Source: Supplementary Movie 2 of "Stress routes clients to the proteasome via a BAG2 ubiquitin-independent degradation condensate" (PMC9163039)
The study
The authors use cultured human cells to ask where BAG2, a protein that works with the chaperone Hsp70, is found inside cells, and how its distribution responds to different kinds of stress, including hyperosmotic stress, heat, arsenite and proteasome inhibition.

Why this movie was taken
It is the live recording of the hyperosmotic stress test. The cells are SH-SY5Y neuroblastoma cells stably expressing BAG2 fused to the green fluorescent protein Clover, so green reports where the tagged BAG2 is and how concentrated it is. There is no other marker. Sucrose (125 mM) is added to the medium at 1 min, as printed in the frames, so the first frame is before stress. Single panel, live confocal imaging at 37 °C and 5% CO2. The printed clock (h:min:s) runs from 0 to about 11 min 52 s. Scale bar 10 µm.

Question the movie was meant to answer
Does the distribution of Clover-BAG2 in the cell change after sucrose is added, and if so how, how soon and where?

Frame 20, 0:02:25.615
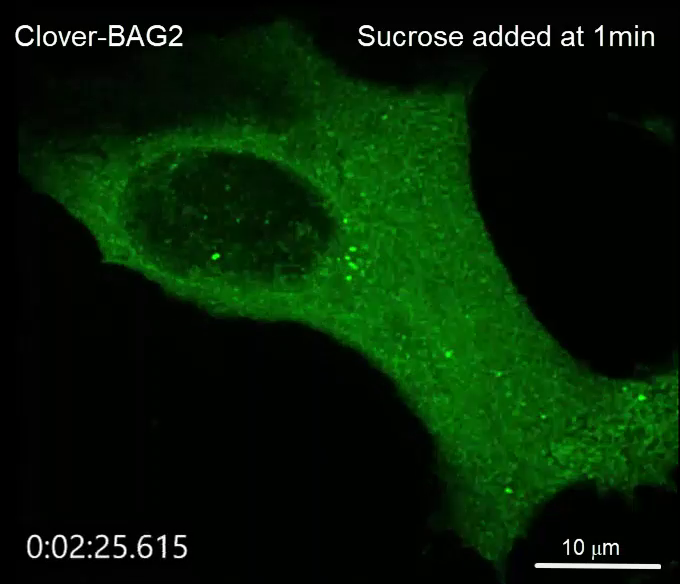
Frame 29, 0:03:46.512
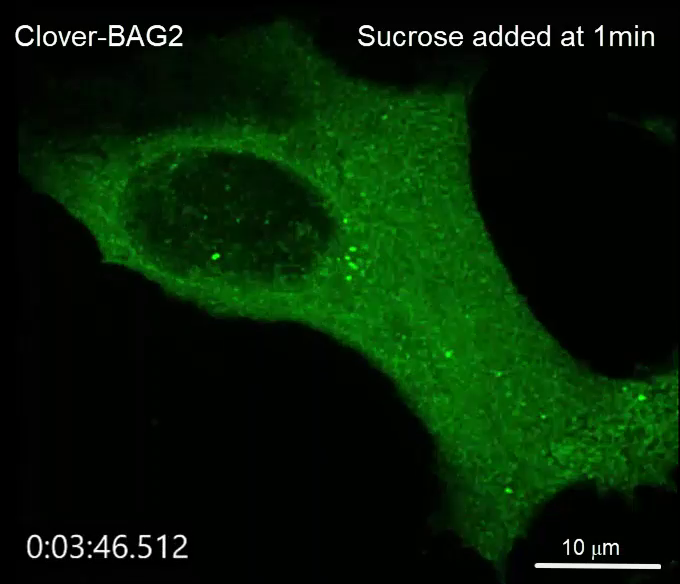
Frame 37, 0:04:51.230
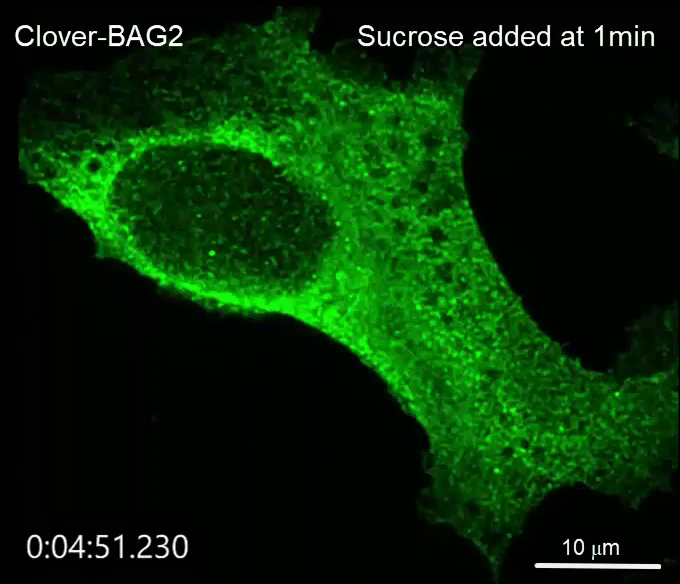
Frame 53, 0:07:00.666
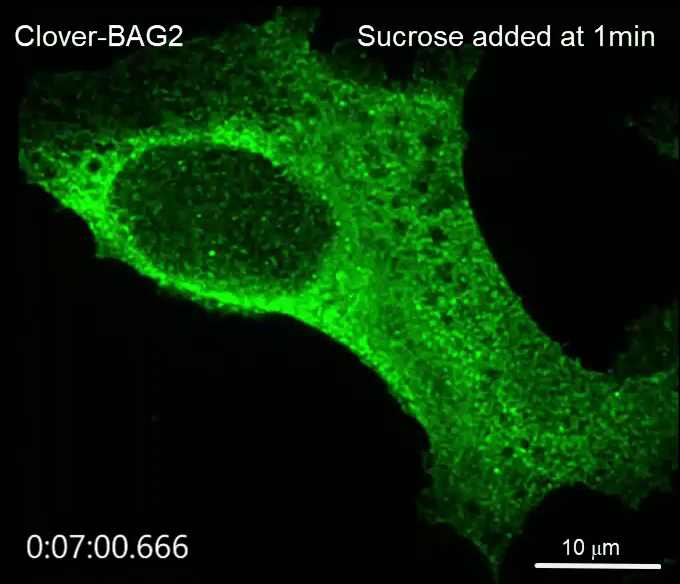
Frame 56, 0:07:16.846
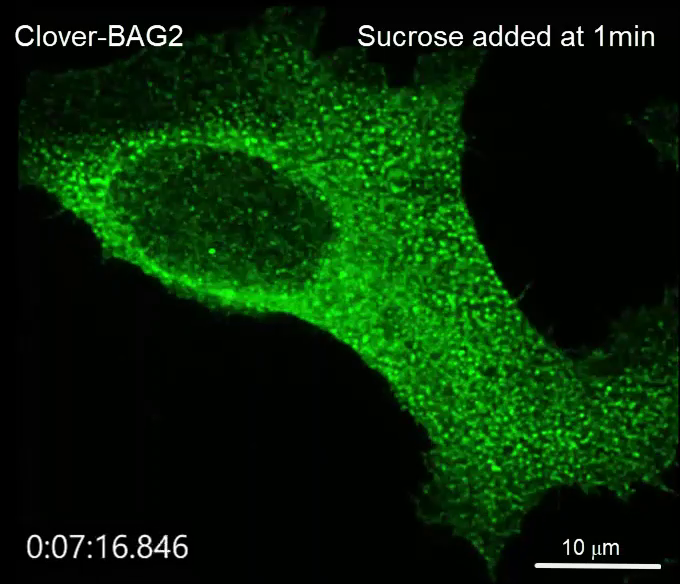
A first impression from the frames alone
BAG2 passes through a brighter, coarse meshwork before discrete foci appear. The frames show three states: dispersed at 2:25, a bright coarse meshwork strongest around the nucleus at 4:51, and separate foci with a dimmer pool between them at 7:16. The peak in overall brightness comes before the foci. If real, this suggests a concentrated or networked intermediate that breaks up into foci, or crowding that has to build up first, rather than direct nucleation of droplets from the dispersed pool. A focal change at 4:51 could mimic part of it, since dark spaces and thin edges come into view at the same time.

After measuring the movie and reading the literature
The "mesh before droplets" is one still image
After sucrose, BAG2 in one filmed cell looks like a bright mesh with holes before it looks like separate dots, but the film holds only five different pictures, the mesh look is in one of them, dots are already present in it, and a test for a connected network found none.

Two tests that a network intermediate needs cannot be run: a free fluorescent protein or volume dye in the same cell, and fast z-stacks. One that could be run came out against it. In 0 of 7 cytoplasmic windows was the bright phase of the meshwork image more connected than scrambled texture with the same power spectrum, though the test caught only 11 of 20 synthetic networks.

The first reader's three looks are there, but in one cell and one film holding five distinct images. The picture changes only at frames 20, 37, 56 and 73, 145.6 s apart, while the clock runs over frozen images. The meshwork is one image. Other proteins condense within seconds of hyperosmotic shock, so this film cannot say what comes first.

Foci are already in the meshwork image. Bright spots in the lower cytoplasm number 4, 5, 65, 123 and 124, with similar jumps in the outer and near-nuclear regions, although the outer count drops from 101 to 85 at the end. The brightness peak is 5-7%, mostly near the nucleus and absent far out; the pool between foci does dim.

Focus probably moved between frames 20 and 37: the nuclear profile grew 9%, against the direction of osmotic shrinkage, and the thin lamella brightened 2.2-fold. Outline and edge measures agree but depend on brightness. Water loss is expected too; free eGFP gains 1.45-fold in another hyperosmotic cell type.

Two results cut against my reading. In 3 of 7 windows the meshwork image is more connected than the blurred foci image, so blur alone does not make it. And mutants that cannot condense look diffuse, without obvious holes, after 15 min of sucrose (Fig. 3c), so excluded organelles alone may not explain the look.

The paper plots a gradual rise in condensed area (Fig. 1f) and appears to print this cell only before and at 15 min. Figs. 2, 3, 6 and Supplementary Fig. 8 show only 15- or 30-min states. In Supplementary Fig. 1a one re-stressed cell has foci, bright cytoplasm and dark voids together, which suggests coexistence. None of the four other movies is hyperosmotic.

The nearest known result is a rare spinodal-like ASK3 pattern. I judge frame 37 an early mix of foci and concentrated cytoplasm, probably at a shifted focus (65%); a network stage is possible but unsupported (about 10%).

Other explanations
1. A real BAG2 network that breaks into foci. Seen for: the visual mesh; 3 of 7 windows more connected than the foci image; gaps deepen later; mutants unable to condense look diffuse (Fig. 3c); ASK3 has a reported rare spinodal-like case. Against: 0 of 7 windows exceed scrambled texture (test sensitivity 11 of 20), one image, foci already coexist, focus probably changed. About 10%.
2. Crowding must build up first, then droplets nucleate. For: brightness is up by frame 37. Against: foci are in that same image; 2.4-min gaps cannot order them; other proteins condense within seconds. About 10% as a distinct stage.
3. Focus change alone or processing alone (image-by-image deconvolution, compression). For: nuclear and lamella changes; Methods describe 40-iteration Huygens deconvolution; compression blocks visible. Against: spots and contrast rise in every region, and brightening is uneven with background fixed at 2, so not one display gain. About 15% as sole cause of the mesh look.

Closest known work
PMC7921423 (opened, passages read) is nearest: ASK3 condenses within seconds of hyperosmotic stress, and a spinodal-decomposition-like pattern is reported as a rare case (their Supplementary Fig. 1h, not viewable here). Same: tagged cytoplasmic protein, hyperosmotic, network-like look. Differs: protein, 1-s sampling, focus control. Left as new: at most a similar look for BAG2 in 1 image of 1 cell.
PMC7948973 (opened): review of rapid condensation driven by concentration and crowding.
PMC12262303 (opened): DCP1A condensates within seconds, close to ER and nearly absent from membrane-free regions.
PMC10363123 (opened): free eGFP photon counts rise 1.45-fold, volume to about 70%, so brightening need not be BAG2-specific.
PMC9163039: source paper (opened).

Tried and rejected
Outer-region connectivity as evidence for a network: not upheld by 7 windows with scrambled controls. Blur of the foci image as the whole cause: fails in 3 of 7 windows. Outline area and edge width as focus evidence: confounded by fixed thresholds. Autocorrelation width: no consistent mesh signature. Loss of the juxtanuclear bright cluster as focus marker: counts 6, 5, 5, 9, 16 do not show it. Tracing mesh nodes into foci: correlation only modestly above shuffle. Single display gain: regional brightening differs. Searches for a BAG2 mesh-to-droplet report found none.

